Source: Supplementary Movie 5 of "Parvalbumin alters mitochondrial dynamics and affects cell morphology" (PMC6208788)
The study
The authors use MDCK cells, a dog kidney epithelial line, to ask what the calcium-binding protein parvalbumin does to mitochondria and to the cell as a whole. They compare control cells without detectable parvalbumin, cells stably overexpressing it (PV-MDCK), and overexpressing cells in which it is knocked down again by shRNA.

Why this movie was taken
It is one of three matching movies, one per cell line, used to look at motility after plating. By file order this one is the PV-MDCK line; the frames themselves carry no cell-line label. It is a single grey-scale panel of transmitted light (called brightfield or phase contrast in the paper) from an IncuCyte live-cell imager, 20x objective, with no fluorescent marker. Imaging began immediately after seeding, one image every 5 min for 2 h (25 frames). The clock is in hours; scale bar 50 µm.

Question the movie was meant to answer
How do the position, size and shape of a parvalbumin-overexpressing cell behave over the first 2 h after seeding?

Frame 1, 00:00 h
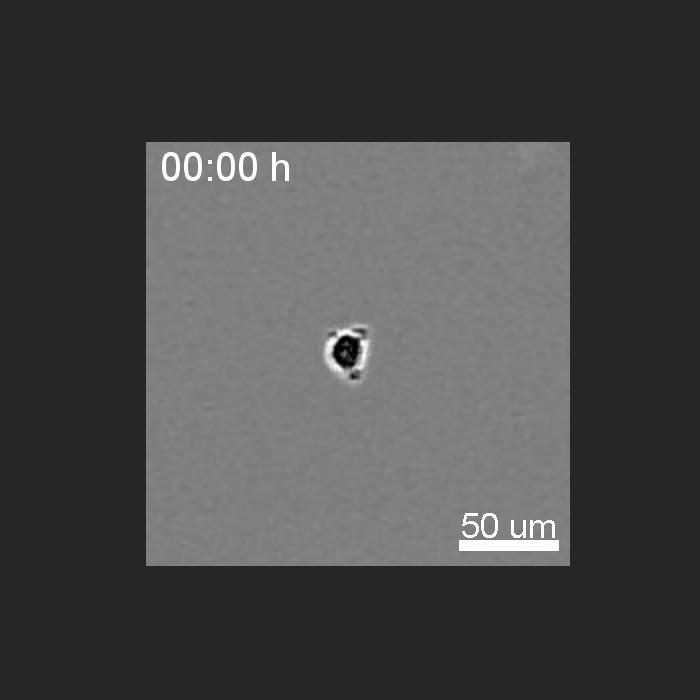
A single MDCK cell, dissociated from its epithelial sheet and with no neighbour in view, has to rebuild its contact with the substrate. In adherent epithelial cells generally, integrins bind the matrix, actin polymerisation pushes the membrane outward, and myosin II in the cortex pulls back. If these forces balance around the rim the cell flattens in place, and if one side wins it polarises and crawls. Calcium influences both sides, through myosin activation and adhesion turnover, and mitochondria supply ATP and take up calcium. Parvalbumin is a slow cytosolic calcium buffer, so overexpressing it could alter these signals and, as the study asks, the mitochondria; neither calcium nor mitochondria can be seen here. The movie tests whether such a cell stays put, spreads or migrates.

At the start the cell is still rounded and thick: its compact body, about 14 µm across, refracts strongly and carries a bright halo, with no broad, thin lamella. It is not perfectly smooth, however. Three small projections leave the body, two on one side and one nearly opposite, probably early actin-driven protrusions or blebs testing the substrate; one still frame cannot separate these. Their placement on opposing sides suggests no settled front yet.

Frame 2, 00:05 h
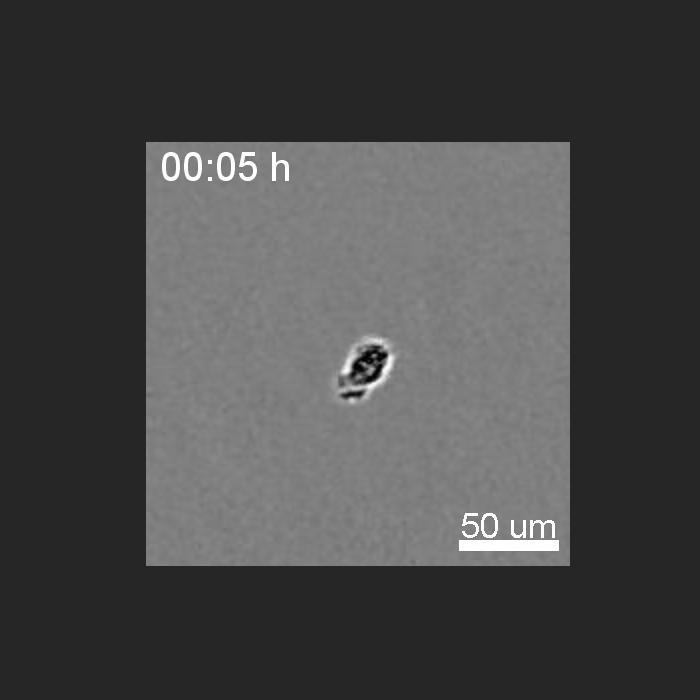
The cell begins to flatten and gains a long axis, so spreading is uneven from the start. The body stretches from nearly round to an oval about 23 by 14 µm, the outline including its halo grows by about a quarter, and internal texture shows through, all consistent with a thinner cell. The two projections on one side are gone, and a broad, flat protrusion plus a smaller one now sit together at one end. Turnover within 5 min suits exploratory actin-driven protrusions, though blebs remain possible, and the cell may also have rotated.

The body appears to jump by about 13 µm, but faint specks on the substrate move about 9 µm in the same interval, so much of this is stage motion. Relative to the specks the body shifts about 7 µm, obliquely but partly toward the protruding end. The outline reaches some 8 µm further there, while the opposite edge draws in about 5 µm. Extension at one end with a smaller withdrawal at the other would do this without any need for rolling. Directed migration needs persistence in later frames.

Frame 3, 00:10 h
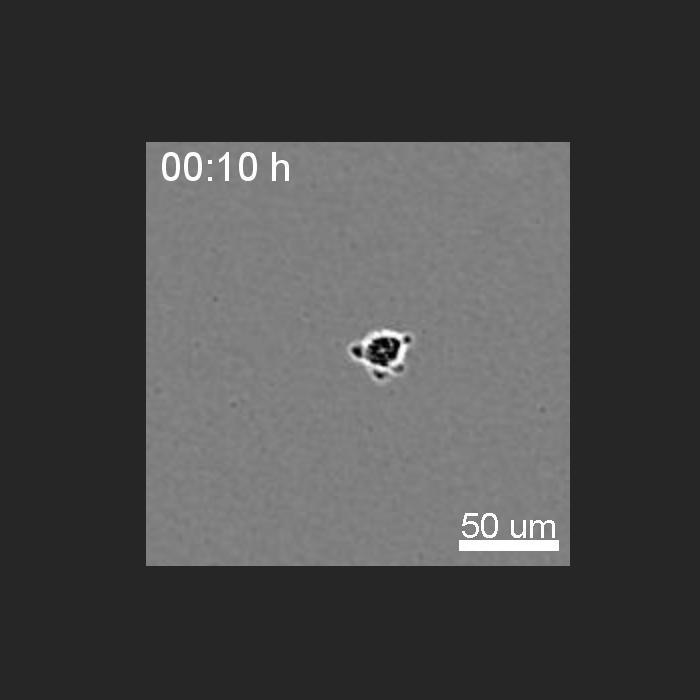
The cell has not kept the elongated shape it took at 5 min. It shortens into a compact body of about 16 by 13 µm, close to its starting size, and a thick halo returns, so the first spreading attempt was essentially reversed. A small focus change could exaggerate the halo. Cortical myosin probably pulled the body in before adhesions were strong enough to hold it.

The broad protrusion is gone. Four short, rounded knobs now surround the cell: a large one on one flank, a small one on the opposite side and two close together below. Their roundness favours blebs, where pressure pushes membrane off the cortex, though stubby actin-rich protrusions would look similar. With no dominant side, the cell still has no stable front.

Relative to specks on the substrate the body moves roughly 6 µm, away from the previously protruding end, so most of its last step is undone and that end did not lead. Withdrawal there exceeds the advance opposite. Contraction pulling in a weakly held end fits better than directed crawling, though rolling cannot be excluded.

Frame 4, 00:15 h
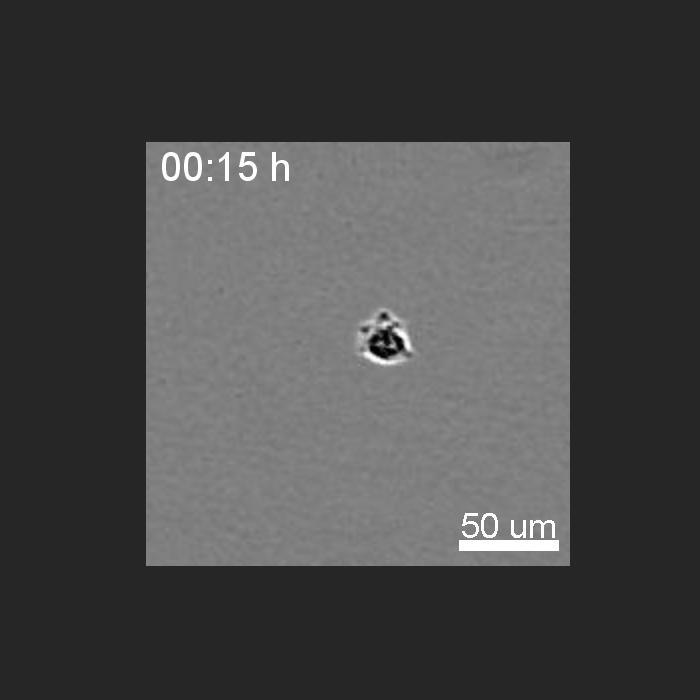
The cell stays where it is and rearranges its rim more than it spreads. The body remains compact at about 17 by 15 µm, but the two knobs on its lower edge are gone. The largest knob now lies on the opposite edge, with smaller ones beside it and a short taper on one flank. Local collapse and regrowth of blebs or actin-driven protrusions could do this within 5 min. So could a rotation of roughly a quarter turn carrying the old knobs round, which would mean that the cell is still only loosely attached.

One new feature is a faint, low-contrast skirt between the knobs on one side, where the halo weakens. It is probably thin membrane beginning to spread, perhaps an early lamella, while the thick halo opposite marks a still steep edge.

Relative to specks on the substrate the body shifts less than 2 µm, after own steps of about 7 and 6 µm. Strengthening adhesion could explain this pause, as could a balance of pulls around the rim; one small step cannot separate these.

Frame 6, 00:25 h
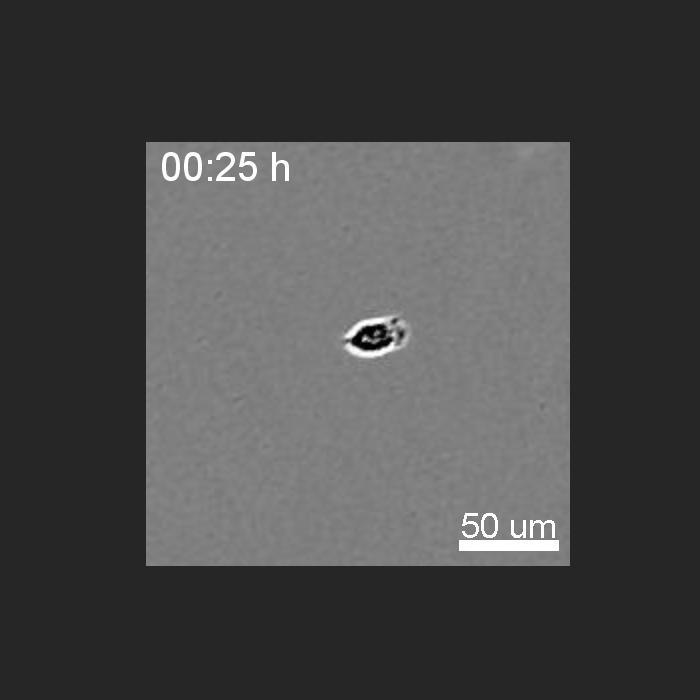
The cell has taken on a front-and-rear shape, but its polarity is not yet stable. By 25 min the body has narrowed to about 20 by 12 µm. A thin skirt containing dark spots extends roughly 8 µm from one end, and a short, pointed process leaves the other. The skirt is probably an actin-driven lamella, perhaps with remnants of the earlier knobs, and the point could be a small attachment or retraction fibre.

At 20 min, the skirt instead spread along the side and end nearly opposite its present position. It therefore collapsed and regrew within 5 min, or the weakly held cell rotated.

Relative to specks on the substrate, the body moves about 5 µm by 20 min, mostly away from the longer part of that skirt, then about 6 µm toward the pointed end, away from the present skirt. Neither skirt is therefore leading at the time it is seen; the present one may be trailing membrane behind an advancing point. These steps show that the pause at 15 min was not the start of a lasting hold.

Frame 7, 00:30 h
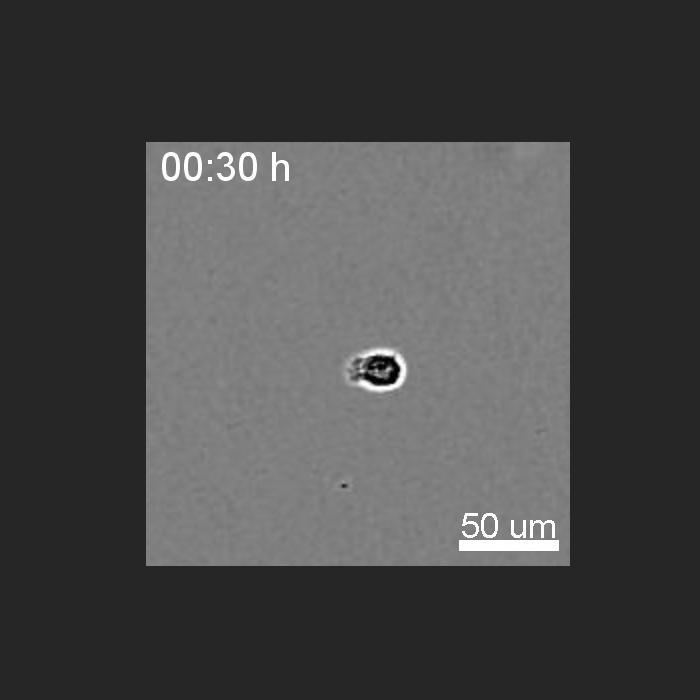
The cell reverses its front-and-rear shape again, so the polarity seen at 25 min did not hold. The end that carried the skirt is now blunt and rounded with a thick halo, while the formerly pointed end bears a thin, uneven skirt about 9 µm long, containing dark, finger-like lobes. The main body is rounder, about 18 by 15 µm. Myosin contraction could have withdrawn one protrusion while actin assembly built another opposite. A half-turn of a weakly held cell would look the same, and 5 min sampling cannot separate the two.

Most of the large apparent jump is stage motion. Relative to specks on the substrate the body moves about 7–8 µm, roughly along the cell's own axis, while the outer edges of the cell shift only about 4 µm or less. The body thus slides within a nearly fixed outline, onto the ground where the 25 min skirt lay, and part of the new skirt covers ground it has just left. The earlier skirt may therefore have been a usable foothold after all, and the present one could be trailing membrane rather than a new front.

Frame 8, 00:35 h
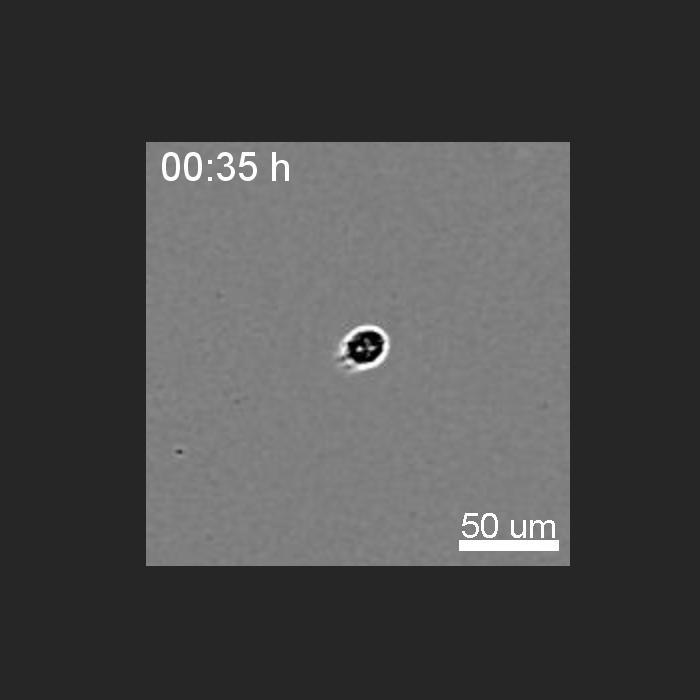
The cell moves onto its own skirt, so for one step the thin membrane lies on the leading side. Relative to specks on the substrate, which account for most of the apparent path, the body travels about 10 µm, or 2 µm/min, toward the skirted end and now covers more than half of the thin rim's former ground. The front edge gains some 7–8 µm while the blunt rear, still under a thick halo, withdraws about 11 µm. Myosin-driven withdrawal at the rear, pulling on a skirt that had gained some hold, would do this; rolling of a weakly held cell remains possible.

The skirt shrinks from a lobed fringe about 14 µm wide to two short, dark strands about 6 µm long, swung by about 30° but still at the same end. They could be the remaining lamella ahead of the body, or shrinking lobes. The dark body stays about 18 by 15 µm, so the move brings no measurable spreading. Its darker interior with bright spots may mean a thicker cell, or a focus change.

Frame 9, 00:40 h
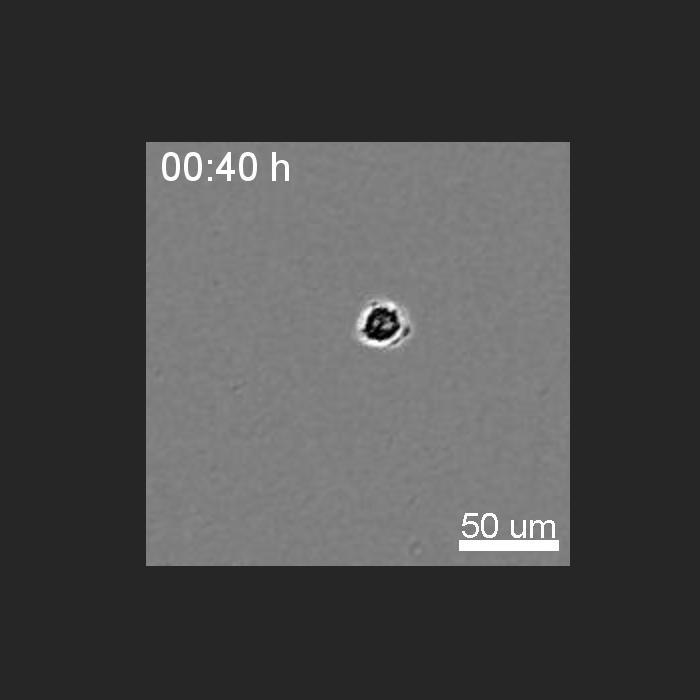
The cell turns back again, away from the end it had just moved toward. Relative to specks on the substrate, the body shifts about 10 µm roughly opposite to the two strands seen at 35 min, which are gone, and undoes most of its last step. Since 25 min it has now gone back and forth along roughly one line, in steps of about 6–10 µm. The strands may have been held by small adhesions that let go as myosin contracted. The old end withdraws about 10 µm while the far edge advances about 13 µm, so the cell shifts almost as a unit; rolling of a loosely held cell is therefore as likely as contraction.

The cell again fails to keep its polarity. New thin membrane, with a dark lobe and narrow strip, curves for about 13 µm around a flank that was blunt before, and a small knob has appeared roughly opposite. Actin-driven regrowth probably explains this, though rotation could too. The body stays near 17 by 15 µm under a thick halo, so lasting spreading has not begun.

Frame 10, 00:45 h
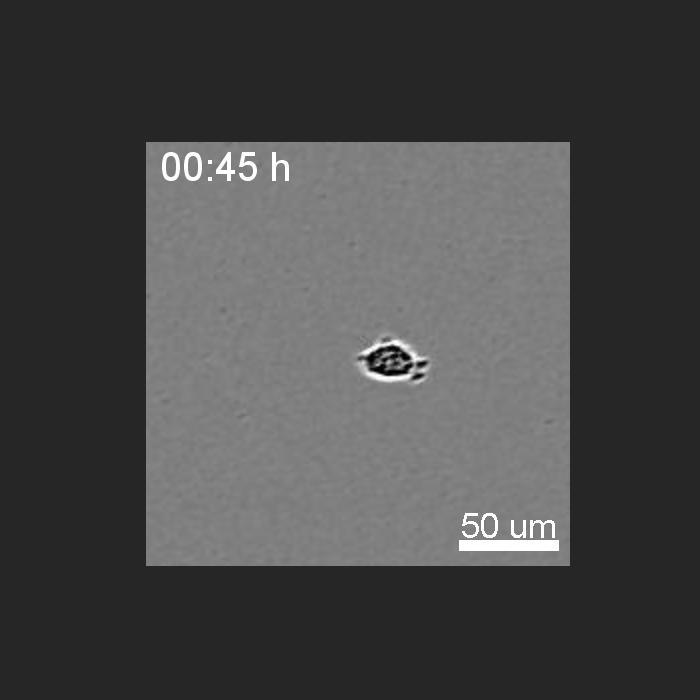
The cell begins to spread again, and this time it keeps its protrusions roughly where they were. The body lengthens from about 17 by 15 to 22–24 by 15 µm and internal texture appears, so it is probably flattening. The lobe and strip seen on one flank at 40 min now correspond to two dark lobes reaching about 8 µm from that end, a small spur at the opposite end has become a pointed process, and the upper knob remains. Actin-driven extension with new adhesions at both ends would stretch the cell this way, with no need for rolling, though adhesions are not visible.

The cell's image shifts about 19 µm, but specks on the substrate move about 14–15 µm the same way. Only about 4 µm is the cell's own, and it runs mostly across the new long axis, away from the upper knob, rather than toward either end. The cell is therefore reshaping between its two ends more than it is travelling.

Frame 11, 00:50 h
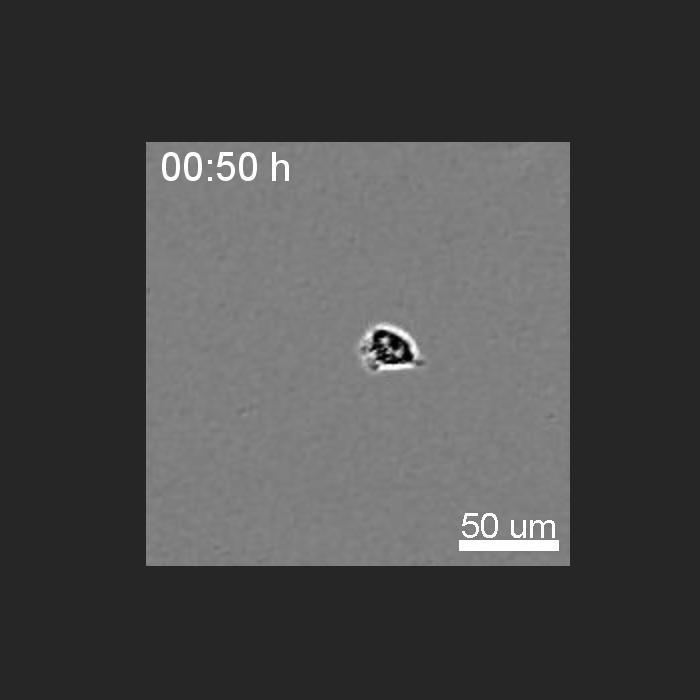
The cell shifts its protrusive activity to the opposite end, but this time without rounding up completely. A broad, granular skirt about 7 µm deep replaces the pointed process there, probably actin-driven lamella bearing small knobs. At the other end the two dark lobes have shrunk to one fainter, thin strand, near where the upper lobe was, perhaps a retraction fibre left as myosin pulled membrane in. The body is about 22 by 17 µm, barely shorter than before, and its texture still shows, so more of the spreading persists than after the first attempt at 5 min.

One flank is now straight between the strand and a knob at the skirt's corner, while the flank opposite is domed and has lost its knob. A cortex under tension between two anchored points would look like this, though adhesions remain unseen.

The body shifts about 6 µm toward the domed flank, but background specks move perhaps 2–3 µm the same way. The remainder could be reshaping, and it does not follow the skirt.

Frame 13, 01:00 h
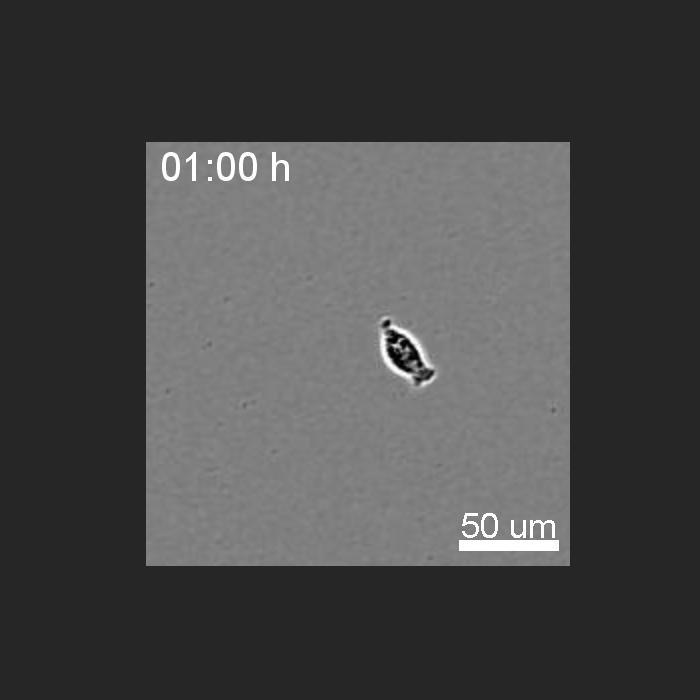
The cell polarises along one axis, and its own movement agrees with its protrusion more clearly than before. Where a thin strand remained at 50 min, a fan-shaped foot about 10 µm wide now projects, probably an actin-rich lamella. The foot formed first, while a ragged fringe still covered the opposite end; that fringe then shrank to one rounded knob, consistent with myosin-driven withdrawal at a rear. The 50 min strand, which I read as a possible retraction fibre, may instead have been a foothold from which the new front grew.

The body narrows from about 22 by 17 to 26 by 13 µm, so the cell has elongated without clearly gaining area. Bright halos along both flanks suggest steep, tensed sides between two attached ends, though adhesions are unseen.

Measured against background specks, the body advances about 7 µm toward the foot, nearly all of it in the first 5 min. Crawling is now plausible, but the long axis also swung, so reshaping or pivoting may contribute.

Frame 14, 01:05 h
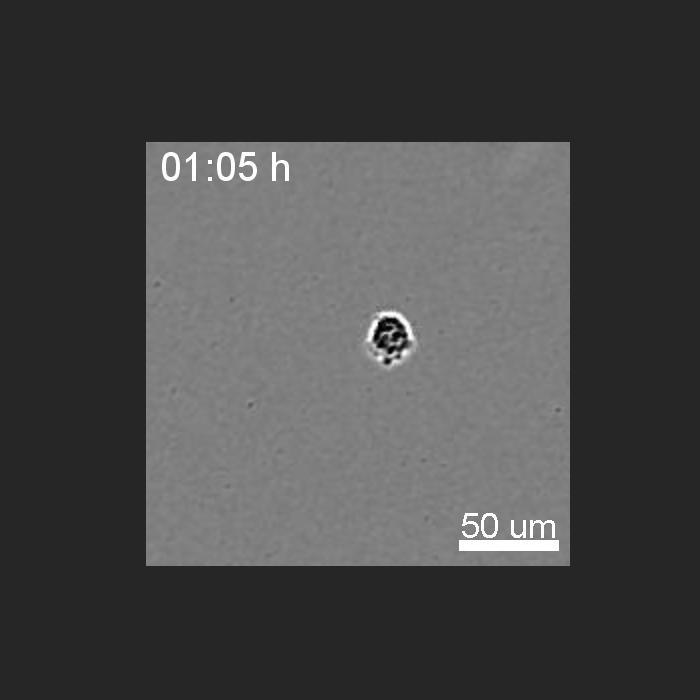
The cell loses its polarity again: its front lets go, and the body snaps back toward what looked like the rear. The foot is gone from its old place, and against background specks, which move about 2–3 µm, the body shifts roughly 13 µm away from it. It now lies over the spot where the small knob was. Probably the foot's adhesions failed under myosin tension, making the knob the firmer anchor. My reading of the knob as a withdrawing rear now looks doubtful, and the advance it supported is more than undone. Detachment and rolling remain possible.

The body goes from about 26 by 13 to 19 by 18 µm, roughly the same area, so it has mainly changed shape. A domed edge with a thick halo faces the old knob's side. Opposite, a thin skirt 8 µm deep, bearing several dark knobs, covers a much wider part of the rim than the foot did. It is probably new lamella mixed with remnants of the collapsed front.

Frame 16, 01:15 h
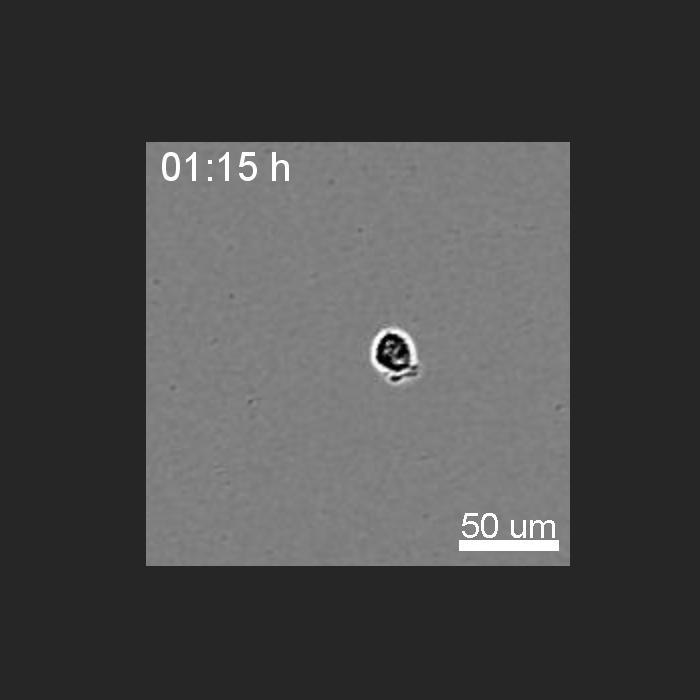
The cell takes back most of its last move, which again argues against a lasting direction. Measured against background specks, the body moves about 10 µm toward the side that bore the skirt, partly undoing the roughly 13 µm recoil the other way. At first the broad skirt shrinks to a small knob, the body tightens to about 18 by 15 µm under a thick halo, and an elongated knob sticks out of the formerly domed side. That knob lies about where the domed edge had been, so it was probably an anchored tail left behind as the body pulled away, though a new bleb or protrusion is possible. It then disappears, so the firmer anchor I proposed on that side did not last.

At the opposite end, two dark strands now run along the rim, the longer about 13 µm. They are probably the thickened edge of new lamella, or a ruffle. The body, about 19 by 16 µm, shows no lasting spreading.

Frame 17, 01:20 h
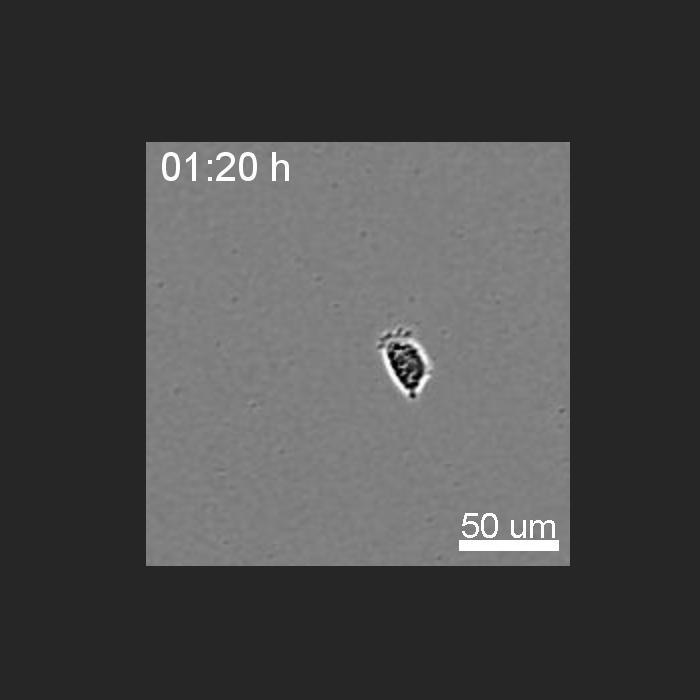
The cell elongates and keeps moving the same way, so for once a direction lasts beyond a single step. Against background specks, which shift about 2–3 µm, the body advances roughly 6–7 µm toward the end that carried the two strands. That end now tapers through their former position to a small dark knob about 7 µm beyond it, so the strands probably marked a real leading lamella that the body has moved into. Actin assembly and new adhesion there would explain this, though rotation remains possible.

The opposite edge pulls in only about 3 µm and leaves an arc of small dark knobs close to where the domed rim had been. They are probably retraction remnants still held to the substrate; new protrusions would look similar.

The body stretches from about 19 by 16 to 25 by 15 µm and its granular interior shows, consistent with modest flattening under tension between the two ends. My 01:15 reading against a lasting direction was thus too firm, although similar elongated shapes collapsed before.

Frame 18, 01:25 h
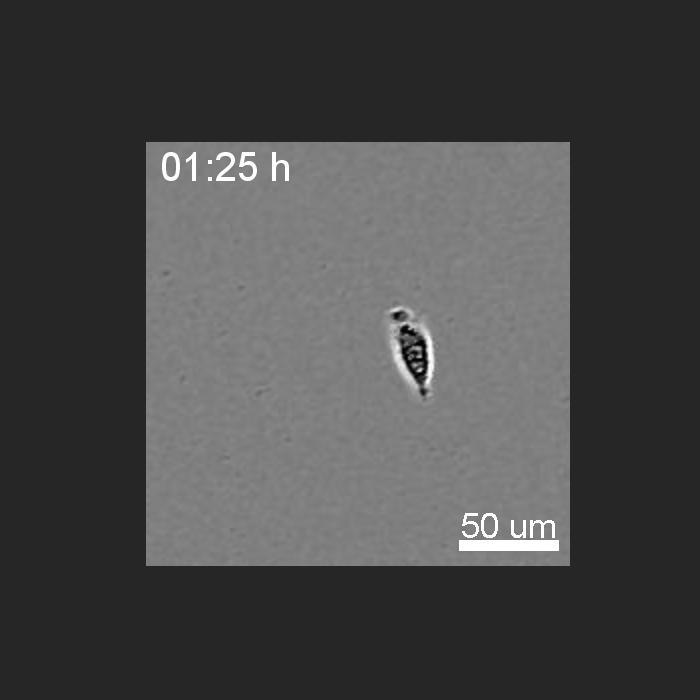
The cell stretches into a spindle with activity at both ends, and its advance stalls. Background specks shift about 6–7 µm and the body centre moves almost exactly with them, so there is little net travel. Relative to the specks, the dark knob at the leading end pushes about 5 µm further out, probably by actin assembly at an anchored tip.

The other end does not follow. The arc of small knobs is replaced by one rounded lobe about 8 µm wide, set off from the body by a paler neck and reaching slightly beyond the arc. It could be a bleb, merged knobs or a new protrusion, so my 01:20 reading of retraction remnants now looks less secure.

The body goes from about 25 by 15 to 29 by 12 µm, while the tip-to-tip length rises from about 35 to 44 µm. The dark body keeps nearly the same area, but the whole outline, lobe, tip and halo included, grows by about a sixth. Broad flank halos suggest that the cell body is being stretched between two footholds, while most of the added area lies at the ends rather than all around the rim.

